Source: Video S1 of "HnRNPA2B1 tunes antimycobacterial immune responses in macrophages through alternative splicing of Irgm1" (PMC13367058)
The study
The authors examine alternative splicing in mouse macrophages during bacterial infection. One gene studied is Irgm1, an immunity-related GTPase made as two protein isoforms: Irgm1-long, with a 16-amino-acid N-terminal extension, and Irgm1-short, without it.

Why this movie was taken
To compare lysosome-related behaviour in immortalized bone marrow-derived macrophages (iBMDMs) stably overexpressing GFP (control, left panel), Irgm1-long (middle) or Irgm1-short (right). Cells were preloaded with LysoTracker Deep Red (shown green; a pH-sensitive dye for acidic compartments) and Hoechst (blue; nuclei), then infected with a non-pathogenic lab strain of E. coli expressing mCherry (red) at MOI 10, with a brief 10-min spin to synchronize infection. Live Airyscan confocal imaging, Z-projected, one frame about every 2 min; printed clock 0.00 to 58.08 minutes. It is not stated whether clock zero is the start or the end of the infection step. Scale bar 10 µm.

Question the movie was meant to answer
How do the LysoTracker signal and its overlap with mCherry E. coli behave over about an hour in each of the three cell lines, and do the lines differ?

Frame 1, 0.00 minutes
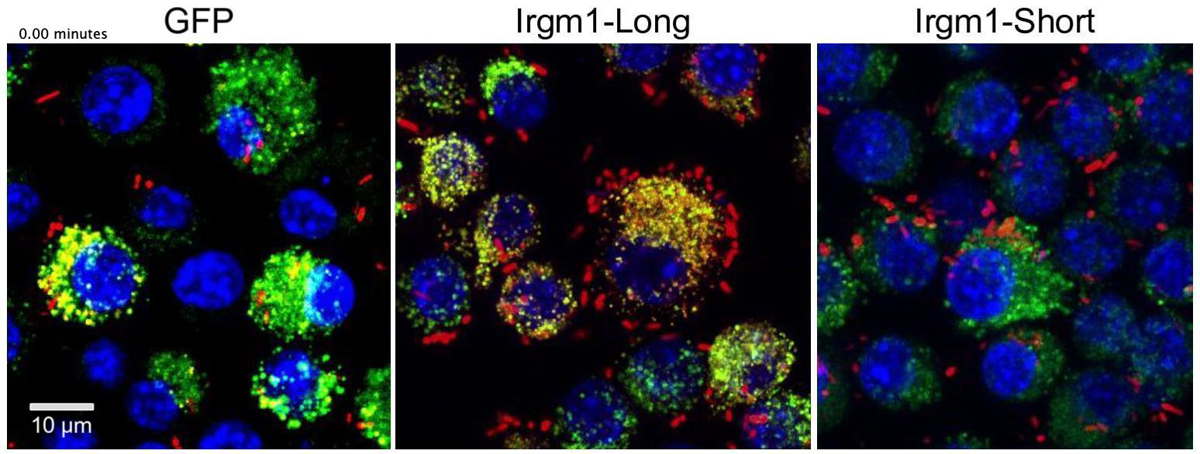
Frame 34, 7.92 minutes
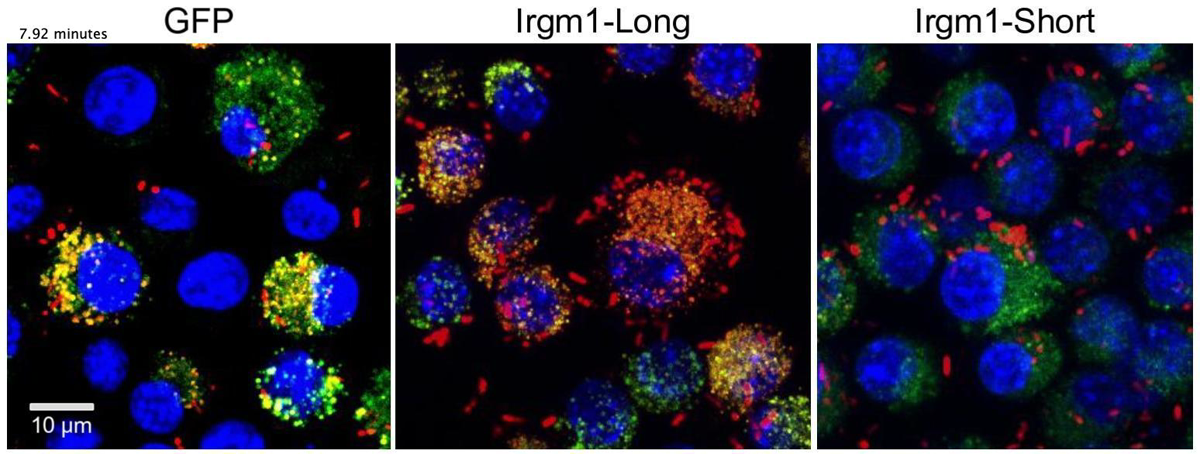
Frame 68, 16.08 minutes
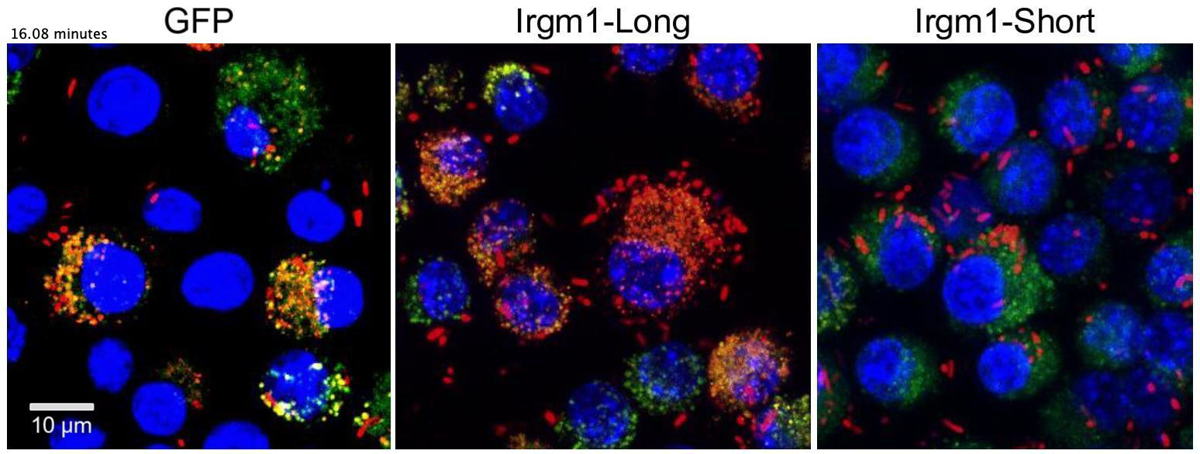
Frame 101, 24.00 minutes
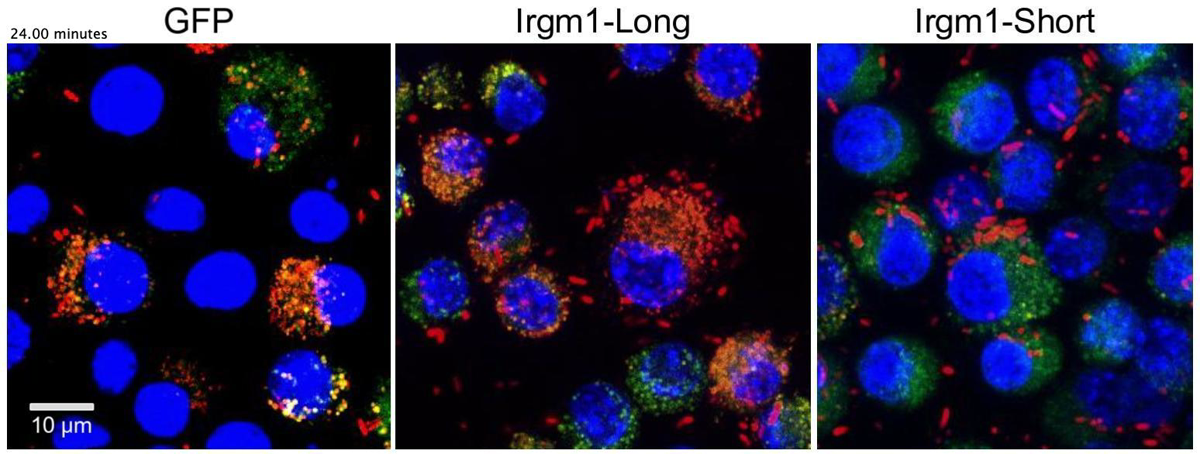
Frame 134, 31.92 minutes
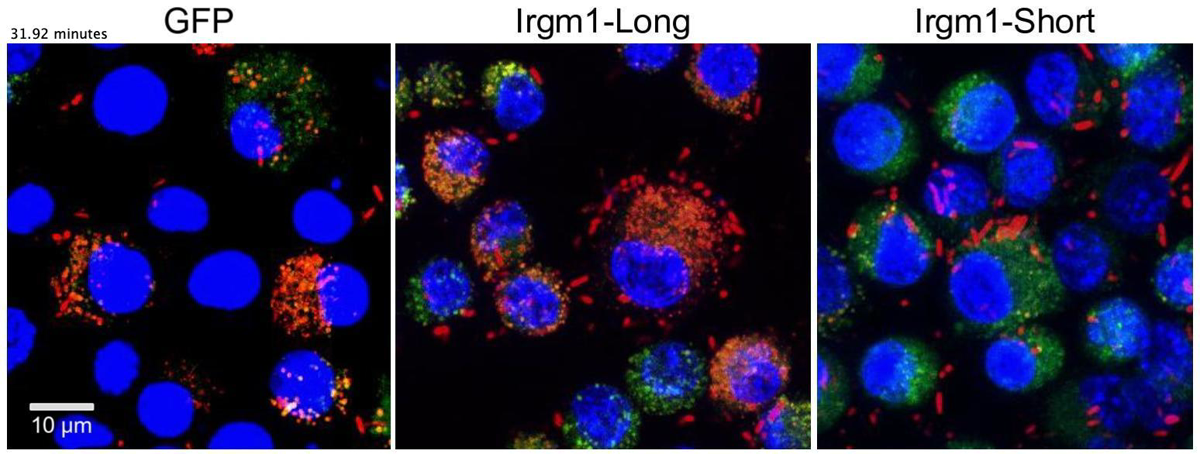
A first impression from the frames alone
LysoTracker follows three trajectories: loss in controls, dip and recovery in Irgm1-long, net gain in several Irgm1-short cells. Frames show: control vesicles lose LysoTracker throughout. Irgm1-long cells reach a minimum near 16–24 min and then regain signal. Several smaller Irgm1-short cells brighten from early on, with clearer puncta. Inference: irreversible bleaching alone cannot produce a rise, so dye uptake, redistribution, more acidic compartment or a focus change must contribute in two lines. An isoform effect on lysosome maintenance is possible, but starting dye load, vesicle content, cell layering and possibly exposure differ between panels.

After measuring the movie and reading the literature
Acid-dye signal fades, recovers or grows by line
Over an hour with bacteria, a dye marking acidic compartments faded in control macrophages (8 of 9 cells), dipped and then climbed in cells making long Irgm1 (10 of 11) and ended clearly higher in half of those making short Irgm1 (6 of 12), but each line was filmed once, the cause is untested, and the paper already plots the averages.

The cause of these trajectories cannot be tested here: one field per line was filmed, with no uninfected well and no pH-only probe. What follows is what can be seen.

The three behaviours are in the pixels. In the control field LysoTracker falls and stays low: 8 of 9 cells end below 0.8 of start and none gains. In Irgm1-long, 10 of 11 cells climb more than the control noise limit from a minimum mostly at 12-24 min, but only 4 of 11 end clearly above their start. In Irgm1-short, 6 of 12 end clearly higher, four clear cells by 2.4- to 4.1-fold, while 3 of 12 decline after 24 min. "Net gain in several" is accurate; "the line brightens" is not.

Hoechst leak does not explain the rise: control nuclei reach near saturation without green. Gross refocusing is unlikely, because red sharpness is stable, but green sharpness falls in Short and cells round up, so some layering effect remains possible. ROI size keeps the direction in 10 of 11 cells tested, not always the size. The reader's inference that bleaching alone cannot produce a rise is supported.

I first favoured starting dye load as the driver. A test against this came out negative: late gain and early loss rate are unrelated to starting load in Long and Short, and weakly loaded control cells do not gain. Load lowers the end/start ratio in Long (rho -0.85) but not in Short (-0.22). Proportional dye loss plus a load-independent later gain fits better. A difference between lines or fields remains at similar displayed brightness, and one field per line cannot separate isoform from field.

The source paper settles much of this. Fig. 5F plots these curves: Long dips and recovers, Short rises, and the control average also turns upward after about 45 min, unlike the filmed control. Fig. 5E is the filmed material. The text says only that Long exceeds Short and that Short fails to maintain low pH; the upturns are not discussed. Short starts lowest and gains proportionally most, so a low level should not be read as an inability to gain. Medium was replaced without mention of LysoTracker, so redistribution or renewed acidity are the simple candidates; that is inference.

Among papers opened, Irgm1 loss is tied to poorly acidified lysosomes and E. coli uptake to TFEB activation; neither follows isoforms over time. What is left as new is the single-cell spread and the unrepresentative control field.

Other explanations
Isoform effect on lysosome maintenance or re-acidification: for, the line residual after load and Long overtaking control in Fig. 5F; against, one field per line, control also recovers in Fig. 5F, LysoTracker reports dye amount as well as pH, and Short, argued to impair acidification, gains proportionally most. About 0.2.
Cell rounding, layering or focus: for, Short cells round up and green sharpness falls; against, ROI-summed signal still rises 2- to 4.7-fold in s2, s3, s5 at all ROI sizes, and red sharpness is constant. About 0.15 as main cause.
Response to phagocytosis: for, E. coli DH5alpha uptake moves TFEB to the nucleus within 1 h in RAW cells (PMC10783059); against, rises start within 10-25 min, no uninfected well, and starting red signal does not predict more gain (Long rho with end/start -0.92; late log slope -0.16, Short -0.58). About 0.08.
Prior lysosomal red content rather than dye load: in Long the partial correlation is -0.86 for red and -0.72 for dye, in GFP -0.72 and 0.14, but -0.32 in Short. Collinear with dye and possibly bleed-through; unresolved.
Hoechst crosstalk: rejected as the general cause.
Irreversible bleaching alone: cannot produce rises.
Transporter efflux in controls: LysoTracker Red as a P-gp substrate is an abstract-only lead (PMC5867146); fast Hoechst accumulation in GFP nuclei does not favour it. Under 0.05.

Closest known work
Nearest: PMC13367058 (source; passages and figures opened). Same experiment, averaged trajectories plotted. Left as new: only the single-cell spread (10/11 Long recover, 6/12 Short gain, 0/9 GFP) and the mismatch of the filmed control with the plotted one.
PMC4837601 (passages opened): IFN-gamma-induced Irgm1-/- fibroblasts have Irga6-coated, LysoTracker-poor lysosomes. Same Irgm1-acidity link; loss of function, static, no isoform comparison.
PMC2799677 (passages opened): Irgm1 accumulates around LysoTracker-rich compartments, variably between cells; static.
PMC10783059 (passages opened): DH5alpha phagocytosis activates TFEB within 1 h; no Irgm1.
PMC11543600 (passages opened): photoblueing of red dyes, cites LysoTracker Red conversion; bears on the red channel, not on the rise.
PMC5867146 (abstract only): LysoTracker Red as P-gp substrate.
PMC12570321 (opened, no LysoTracker match): pH probe, method only.

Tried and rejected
Starting load as the driver of loss or gain: came out against in a slope test free of ratio bias; my earlier wording that bright cells lose faster is withdrawn. Load alone for the line difference: insufficient. One shared decay and slope for Fig. 5F: poorer fit, though values were read by eye and the free fit is over-flexible. Hoechst crosstalk: rejected as general cause. Gross refocus: not supported, modest layering change left open. Saturation: would hide, not create, GFP loss. Dye photoconversion to red: inconsistent between cells (g3 red 37 to 64, g1 17 to 18 by 16 min). Limits: compressed RGB movie, hand ROIs, possible panel-specific scaling; movie end/start ratios are below those of Fig. 5F in all lines.

